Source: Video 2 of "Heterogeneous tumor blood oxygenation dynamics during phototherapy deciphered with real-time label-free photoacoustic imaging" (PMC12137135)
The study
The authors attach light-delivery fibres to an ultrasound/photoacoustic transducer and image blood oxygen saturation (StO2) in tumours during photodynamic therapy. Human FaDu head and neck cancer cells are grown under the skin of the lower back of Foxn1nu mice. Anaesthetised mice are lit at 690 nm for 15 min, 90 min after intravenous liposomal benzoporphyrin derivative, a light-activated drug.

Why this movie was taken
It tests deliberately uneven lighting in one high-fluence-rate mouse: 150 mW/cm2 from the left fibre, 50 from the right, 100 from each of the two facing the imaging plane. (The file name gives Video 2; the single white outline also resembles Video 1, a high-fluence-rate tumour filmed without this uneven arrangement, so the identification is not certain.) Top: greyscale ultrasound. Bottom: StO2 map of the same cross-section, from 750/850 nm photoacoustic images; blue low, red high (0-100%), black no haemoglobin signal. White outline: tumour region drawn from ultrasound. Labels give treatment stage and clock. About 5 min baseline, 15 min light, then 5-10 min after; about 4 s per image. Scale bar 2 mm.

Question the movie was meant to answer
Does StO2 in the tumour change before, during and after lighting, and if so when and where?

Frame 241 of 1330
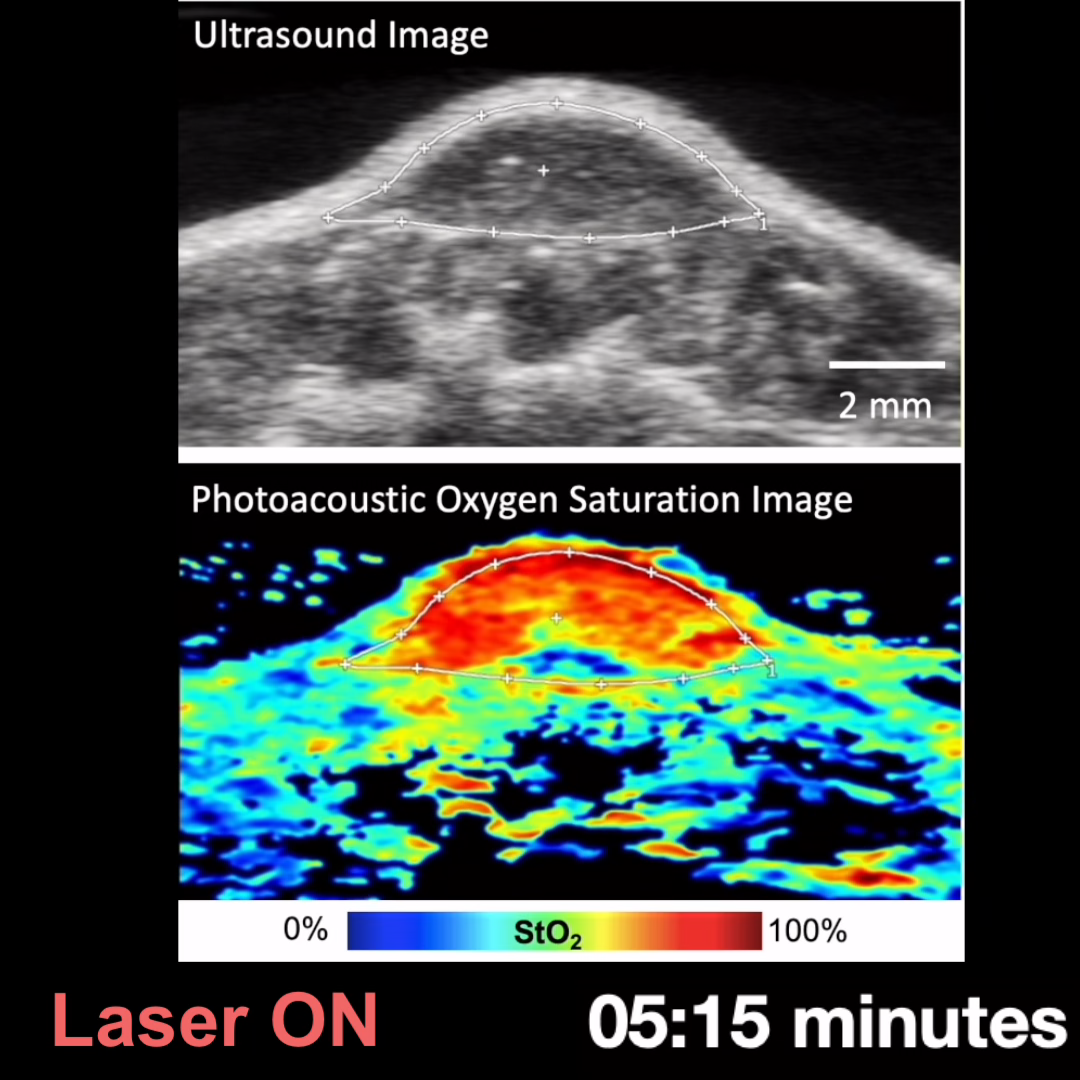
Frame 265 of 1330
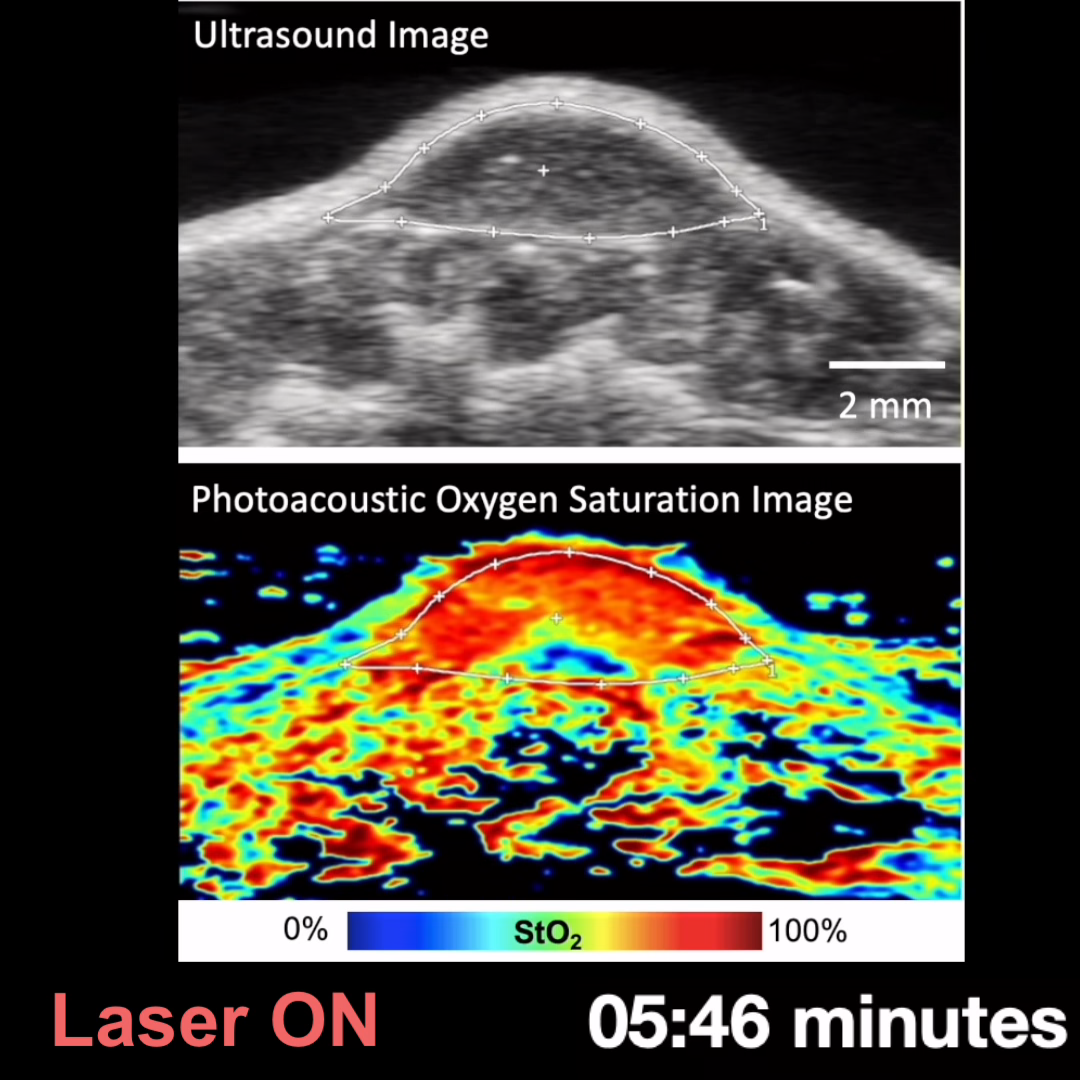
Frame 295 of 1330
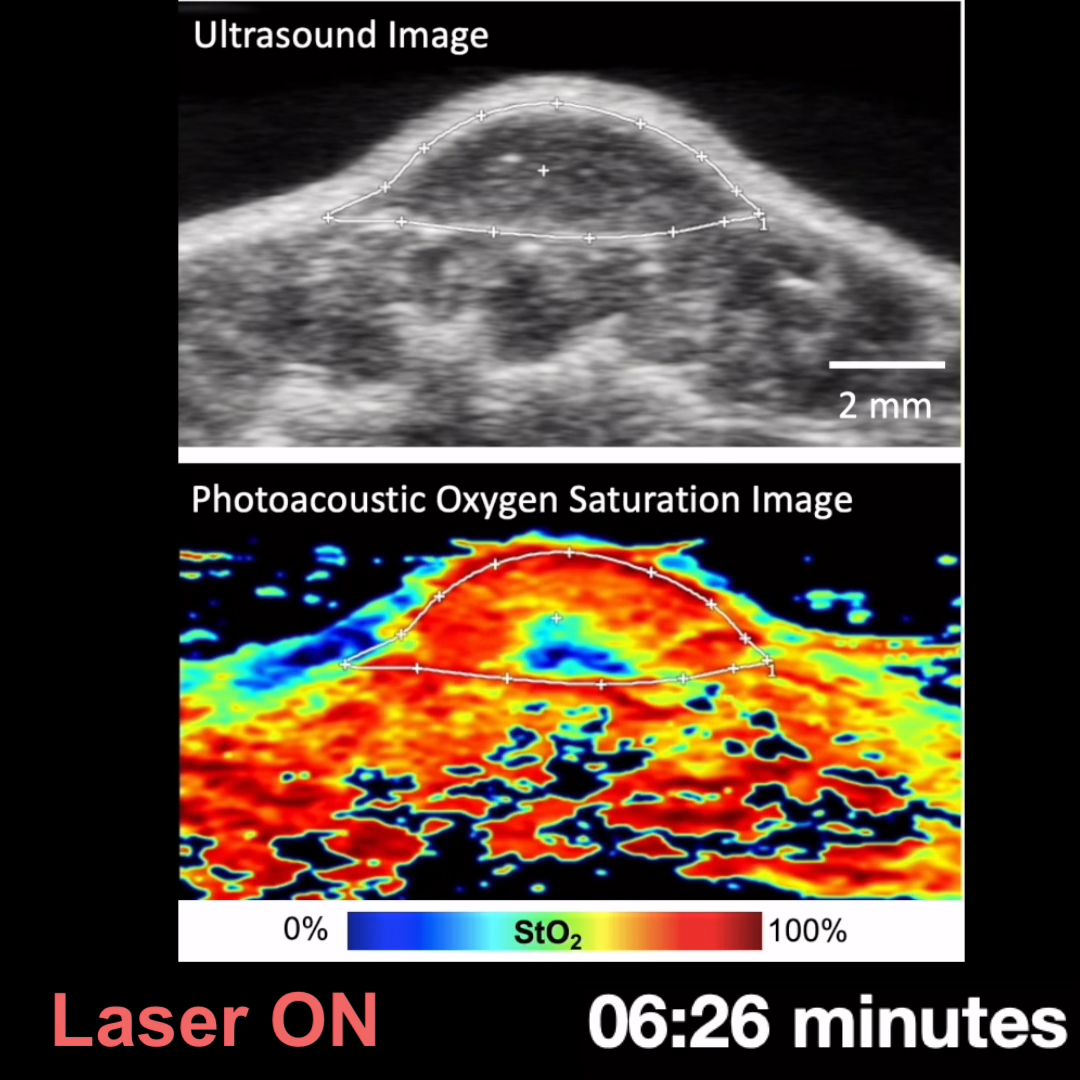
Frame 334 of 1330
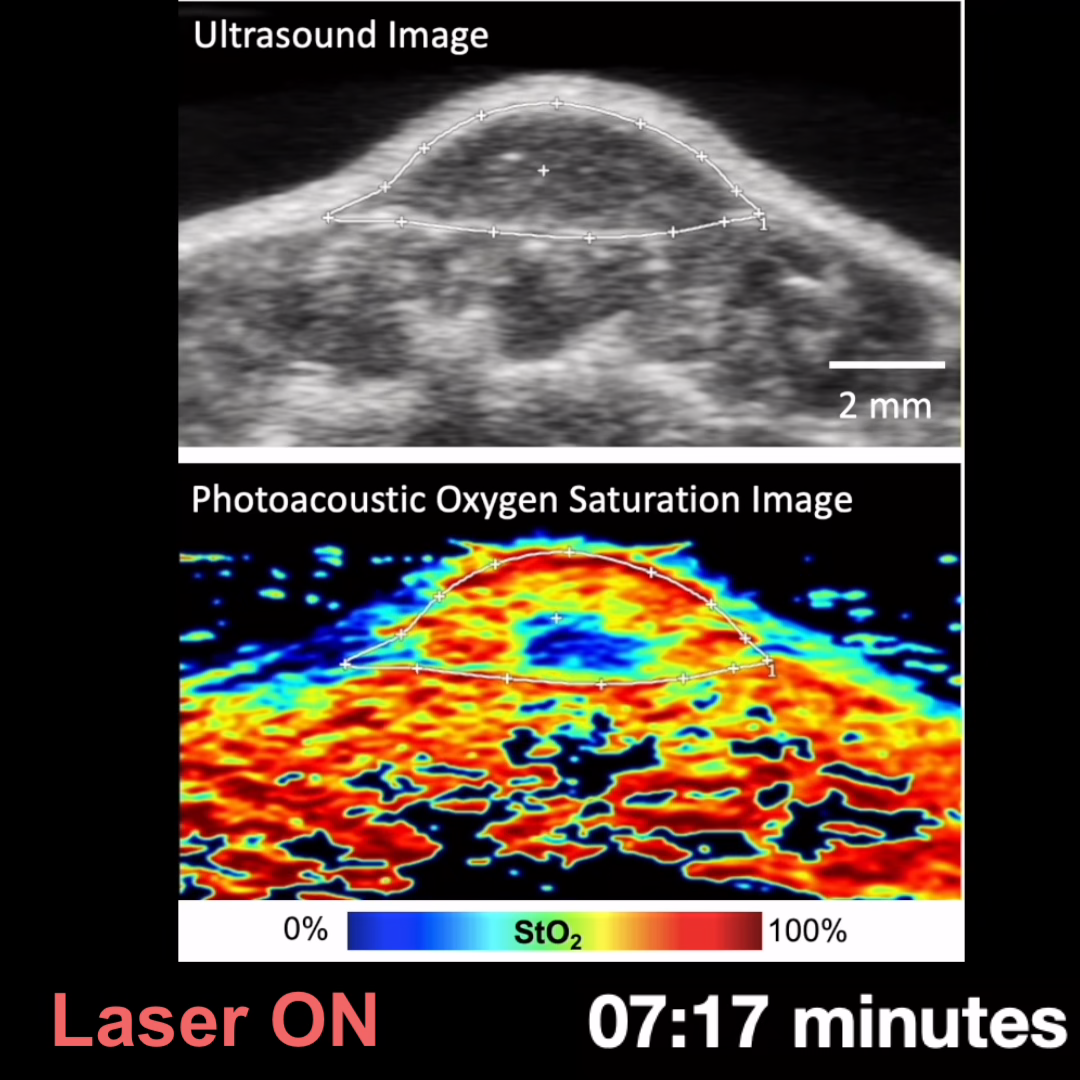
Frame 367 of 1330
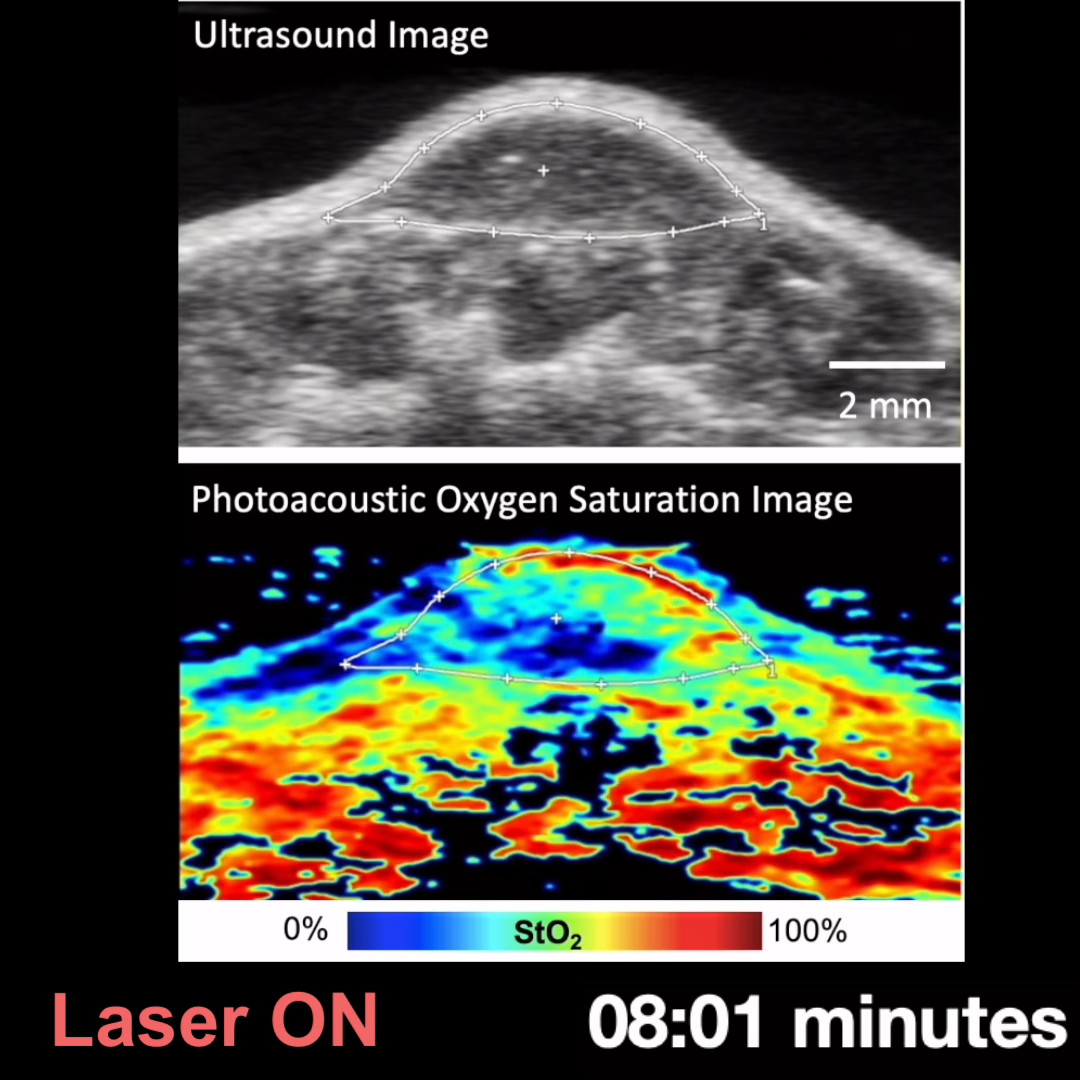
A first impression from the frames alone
Host bed becomes strongly oxygenated early in the light, just before the tumour collapses. Seen: deep left-flank and sub-tumour blood, low and patchy through the 4.5 min baseline, rises to about 75-90% between 5:15 and 6:40. It starts on the left and spreads right, while flank skin and the tumour core fall. Signal also fills some areas that were black. Timing argues against simple spectral colouring: the rise is large by 5:42-5:46, when the overlying skin has barely fallen and most tumour blood is still above 70%. When the tumour then becomes fully deoxygenated, the tissue below falls, although colouring alone would push it up. Known: Photofrin-treated mouse tumours show a flow rise before a fall (PMC7353010). Inference: a host vasodilator or arterial oxygen surge, possibly diverting flow from the tumour. An image-plane shift (ultrasound texture changes at 5:46) or an inhaled-gas change is not excluded.

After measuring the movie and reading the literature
Tissue beneath one treated tumour briefly gains oxygen
In one mouse, blood readings in the normal tissue beneath a tumour went from oxygen-poor to oxygen-rich for two to three minutes soon after treatment light came on, but the tissue moved almost at the same moment and the only other mouse filmed did not clearly repeat it, so the cause is open.

The limits come first. This is one mouse. The only other movie does not clearly repeat the effect: 0 of 3 host regions rise above their pre-light range, although they do climb from just before light and coloured area grows in 2 of 3. No flow, breathing, gas or raw-wavelength data exist, and no light-only host image is shown. The cause is therefore untested.

What is seen is strong. This file is the Fig. 3 mouse with standard lighting. The tumour falls abruptly at light-on, about 4.5 min. From 5.26 to 5.45 min all 6 of 6 host regions begin to rise; deep left goes from 17 to 80%, deep right from 16 to 71%. Baseline scatter is below 2 points. The left leads the right by about 16 s. The same pixels change, and black areas fill.

I judge the rise about 70% likely to be a real gain in blood oxygenation. Sideways shifts of the baseline picture do not reproduce it, gel specks do not follow, and colouring by the tumour is too small and mistimed. Absolute percentages at depth should not be trusted.

Against a simple light effect, the host bed slid about 0.3 mm sideways, starting at 5.45-5.51 min and jumping at 5.77, then relaxed over one to two minutes while the tumour hardly moved sideways. The oxygen rise leads by only 0-3 images. Middle and right bed never fully regain their baseline ultrasound pattern, so a partial plane change remains possible there. In the other mouse, movement before light altered skin and flank readings. A twitch or arousal with faster breathing is therefore as likely as local vasodilation.

Diversion of blood from the tumour is poorly supported at the start: the tumour base loses oxygen before the host gains it and bulk tumour holds steady until about 6.5 min. The later fall proceeds from skin through tumour to deep bed, as expected if oxygen use and vessel shutdown weaken with depth; that is inference.

The paper reports a small tumour rise near 7 min and credits vasodilation, but the text and figures read do not treat the bed. The nearest opened work reports the same rise-then-fall in tumour flow; red light alone raises perfusion, while BPD gave no significant muscle arteriole dilation. What is left is a single new example of a known kind, worth an unmasked re-reading of the authors' light-only scans.

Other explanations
1. Arousal, twitch, breathing or inhaled-gas change (about 35%). For: 0.3 mm bed slide during the rise, relaxing over 1-2 min. In the other mouse, a movement before light changed readings: right flank mean 57 to 70 briefly, left skin 53 to 82. Against: deep left rises before in-plane motion; tumour does not rise clearly. Methods give isoflurane but no carrier gas or monitoring.
2. Out-of-plane shift (about 15%). For: correlation drop at 5.77 min; the middle and right bed never fully recover (0.80 and 0.64-0.69 at 7.1-8.5 min), while baseline deep readings change little with in-plane shift, which cannot test out-of-plane. Against: gradual onset before the jump; left bed recovers to 0.85-0.87 with StO2 still high.
3. Spectral colouring as main cause (about 8%). The two-layer estimate gives about +3 to +17 points for overlying 90 to 75% (assumed optical values). The abrupt tumour fall gave no deep rise by 5.0 min (deep left 17.0 to 18.3), and when overlying blood later deoxygenated the bed fell. Low baseline depth values are probably partly colouring, so absolute values are unreliable.
4. Drug bleaching, laser energy drift (about 5%). Against: reverses, localised, gel specks flat.
5. Flow diverted from tumour (steal), under 10%. Core falls before the host rises and tumour bulk is steady until about 6.5 min. Tumour collapse does begin while the host is at plateau, so a contribution then is not excluded; flow was not measured.

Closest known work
Nearest opened: PMC7353010 (passages): tumour flow rises then falls at light start in all standard schemes. Same sequence; differs in being tumour surface flow, not host-bed saturation. It warns that twitches and deep breaths give flow spikes.
PMC12137135 (source, read): tumour-ROI rise near 7 min attributed to vasodilation; host not described.
PMC12433272 (opening read): a small ALA light dose raises flow and oxygenation in nude mouse skin; normal tissue, but different drug and depth.
PMC9108481 (passages): 670 nm light alone raises perfusion 2.4-fold; no drug, flow only.
PMC2362794 (passages): BPD with 690 nm, slight early muscle arteriole dilation, not significant; and no acute vessel change at 180 min after drug. Counts against a strong drug effect in muscle.
PMC6718604 (passages): tumour pO2 higher right after redaporfin treatment.
Not opened: PMC4406741 (anaesthesia and muscle/tumour oxygenation), PMC12946672 (hyperspectral-photoacoustic feedback).
Left as new: only the depth-resolved rise and fall in the host bed, in one mouse.

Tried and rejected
Uneven lighting as reason for left-first spread: this is the Fig. 3 mouse. In-plane misregistration as the whole effect: shift test fails to reproduce it. Newly coloured pixels as the source: same-pixel test. Global calibration drift: gel specks do not rise, although many sit near the floor, so this test is weak. Tumour colouring: too small, wrong timing. My own earlier claim of a weak repeat in the second mouse: withdrawn, because host StO2 there never exceeded its pre-light range. Preprint not openable.

